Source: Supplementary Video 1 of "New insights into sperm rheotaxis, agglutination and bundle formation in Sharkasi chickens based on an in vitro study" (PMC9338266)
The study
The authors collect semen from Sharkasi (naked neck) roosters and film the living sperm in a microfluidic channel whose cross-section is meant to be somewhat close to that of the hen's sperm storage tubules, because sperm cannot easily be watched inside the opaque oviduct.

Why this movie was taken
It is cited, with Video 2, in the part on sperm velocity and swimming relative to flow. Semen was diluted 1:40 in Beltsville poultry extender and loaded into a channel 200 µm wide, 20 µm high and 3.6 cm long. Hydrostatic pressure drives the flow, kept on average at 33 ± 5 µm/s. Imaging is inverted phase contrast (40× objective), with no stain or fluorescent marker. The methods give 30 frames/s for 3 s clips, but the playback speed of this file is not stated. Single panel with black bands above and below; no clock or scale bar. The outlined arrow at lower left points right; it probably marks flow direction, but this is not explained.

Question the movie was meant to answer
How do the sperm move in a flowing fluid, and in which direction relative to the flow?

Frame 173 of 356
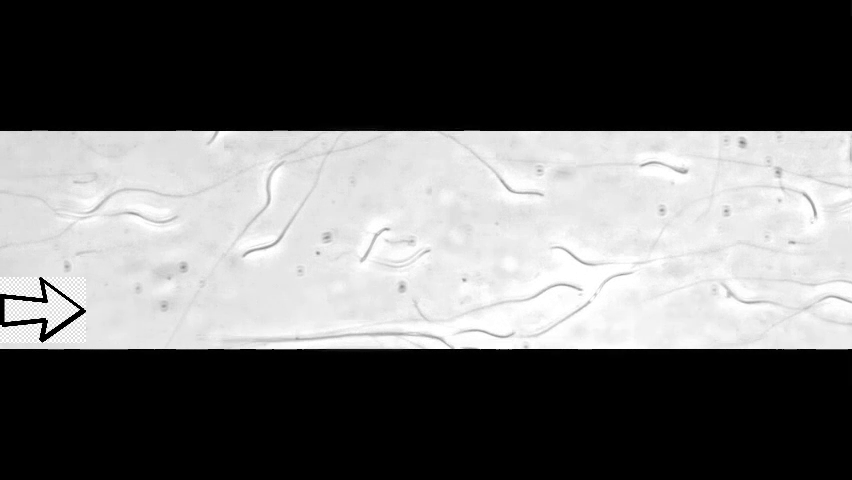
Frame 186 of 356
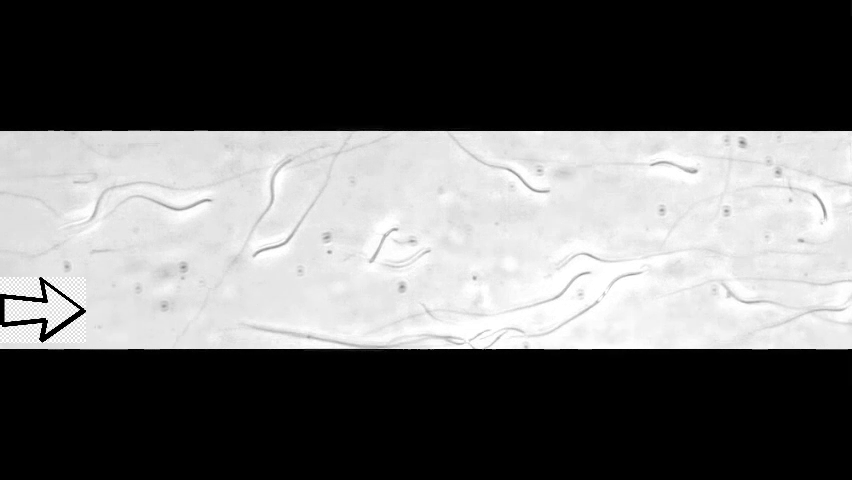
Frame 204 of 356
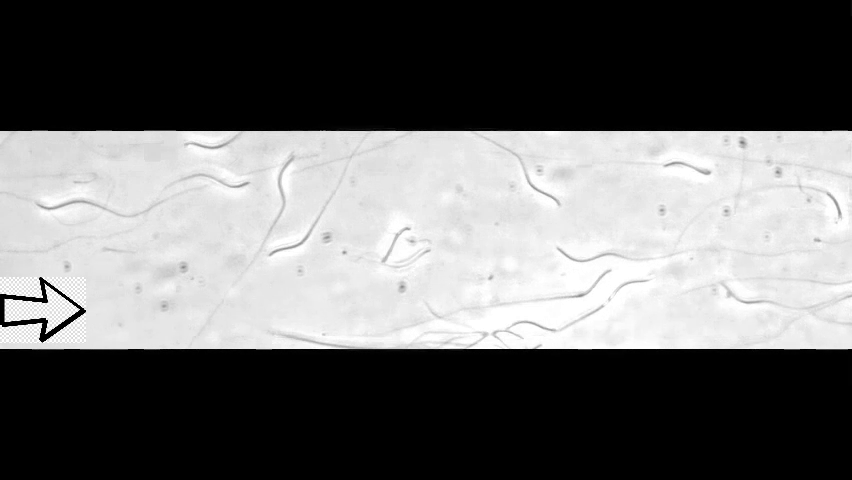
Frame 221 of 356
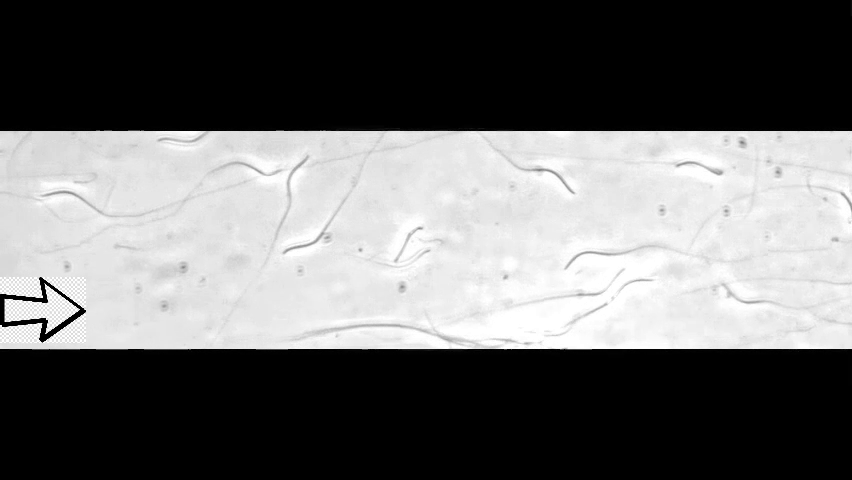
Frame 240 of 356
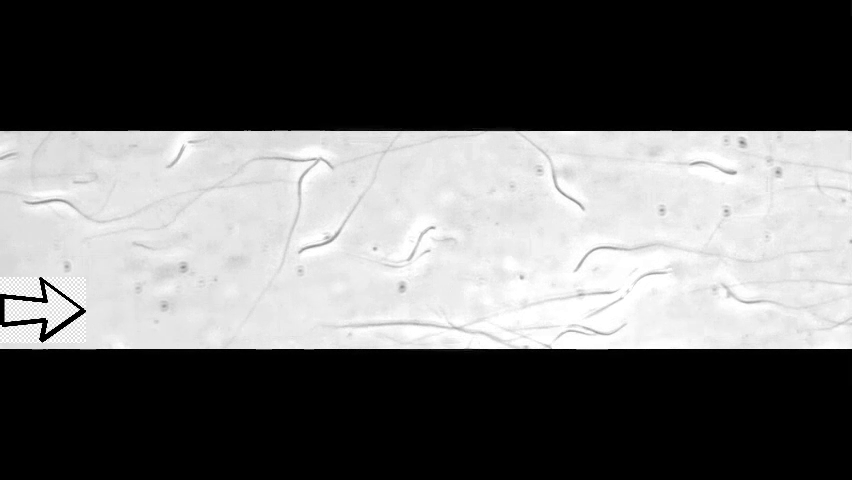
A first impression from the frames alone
After two opposing sperm cross, one stops beating and the other starts losing ground faster. Seen: the lead sperm's front reaches the mid-channel cell around frames 173-193. It holds a raised bend against or across that cell's flagellum by about 204-214, then drifts and fades from focus. The mid-channel cell's raised-front posture recurs near frames 31, 69, 105, 173, 254 and 335. By eye it shifts only slightly downstream before 173 and clearly faster afterwards. The notes report the beat arrest and the slow loss separately. Inference: contact or hydrodynamic loading may have changed both cells, unlike the earlier head-on pair, which both kept swimming. Coincidence, spontaneous arrest, or a change in depth and so in local flow is equally possible with one event.

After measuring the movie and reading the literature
One sperm stiffens soon after passing another
In one meeting of two oppositely facing rooster sperm, the one travelling with the flow stopped beating about 18 to 35 frames after close passes and the other then lost ground somewhat faster, but nothing shows that the meeting caused either change.

First, what is missing. The causal claim needs many crossings, depth at each crossing, and arrest counts in non-crossing cells. None can be had from this file, and the one comparison crossing came out against it. Arrest is seen in 1 of 4 cells, in 1 of 2 opposing crossings; faster loss of ground in 1 of 2 upstream-facing partners.

The arrest itself is plain. The lead sperm, heading with the flow, swings its front about 38 px in a cycle of about 16 frames (hand readings). From frame 203-204 its tail is straight, its front stays raised, and tip height varies by 1.1 px (SD) through frame 228, while neighbours keep beating. Its advance drops from 1.28 to 0.69 px/frame, close to passive objects. It changes shape again near 294-322.

Timing argues against an immediate collision stop. Tips overlap at 168-169 and pass closely at 183-185. The lead sperm then completes another stroke cycle and freezes with a gap of 11-15 px; the 6 px gap at 212-213 follows the arrest. However, gaps of 8-9 px occur at 192 and 196, probably to the rigid sperm beside it, and its tail lies over stuck debris at 200-205. Either is a possible trigger.

The partner's loss of ground rises from 0.145 to 0.283 px/frame, with a break at 171 (141-206), which favours a link. But the rate wanders: 0.257 early, 0.112 before the meeting, 0.356 after, 0.212 at the end. The early fast stretch was itself beside a rigid sperm, so it is an imperfect baseline. The cell also moved sideways and its front darkened. It never stopped beating.

In the head-on pair (frames 139-186) neither cell stopped and the upstream-facing one then advanced upstream. At least three other sperm are rigid in a similar posture, but their arrest was not filmed, so spontaneous arrest is inferred.

The source text read and Figures 1-3 do not report this; Figures 4-7 were not viewed. The nearest opened paper describes transient attachment between mouse sperm; pushed-back sperm are a known class in bull. What is left is one filmed arrest, cause unknown. Two events close in time is likeliest (about 60%); a response to the partner is possible (about 12%), and the specific one-sided delayed arrest about 7%.

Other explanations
(a) Contact or near-field flow between the two sperm changed both, about 12%. For: two close passes and the break at 171. Against: delay, 0 of 2 cells stopped in the other crossing, opposite speed change there. 

(b) The lead sperm was stopped by something else it touched, about 20%. Stuck debris: its tail lies over a stationary particle (about x 580, y 300-305) at frames 200-205, and the paper says bundles stick to debris; but its bend moves on from about x 584 to 602 by frame 220, and its head had passed near the particle at 177-181 without stopping. Rigid sperm: the lead tip is beside it near frame 193, with gaps of 8-9 px at 192 and 196, and the two later drift together; depth is unknown. 

(c) Flow rose for all cells, under 5%. The rigid sperm did not speed up, though its late track is less reliable. 

(d) Tracking or display artefact, about 3%. The frozen shape is visible frame by frame while neighbours beat.

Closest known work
Nearest opened: PMC4354980 (keyword passages). Mouse sperm attach transiently to surfaces or other cells and change orientation and path on release, with little or no change in beat frequency. Same: brief attachment and altered path. Different: no flow, not bird sperm, no beat arrest after crossing in the passages read. 

PMC9535079 (opened by keyword): bull sperm in flow classed as pushed back, swept or swimming downstream; the mid cell is an ordinary pushed-back cell. Crossings not analysed in the passages read. 

PMC4804285 (opened by keyword): human rheotaxis needs no change of flagellar beat; it cites thermotaxis work in which turning sperm keep curved flagella immobile for a short period. 

PMC4031982 and PMC5908526: abstracts only. 

What is left as new: one filmed arrest in one rooster sperm soon after a crossing, cause unknown. Eight searches found no paper on this in birds, which is weak evidence. Beat arrest in other species is recalled, not tested.

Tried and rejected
Mid-cell endpoint track jumped to the rigid sperm after about frame 20, lead track wandered into the edge bundle. A backward lead track followed the rigid sperm, and automatic lead points for 169-182 belonged to the mid cell; hand readings were used there. First breakpoint fit was spoiled by a false edge after frame 312 and by frame 168; refitted. Spectral beat frequency was unstable; bend events were counted instead. Automatic tracking of the head-on pair failed; hand readings replace it. The reader's 'held against or across the flagellum at 204-214' was not supported: the smallest gap, 6 px, comes after the arrest. My earlier claim that the early loss rate is a contact-free baseline is withdrawn.

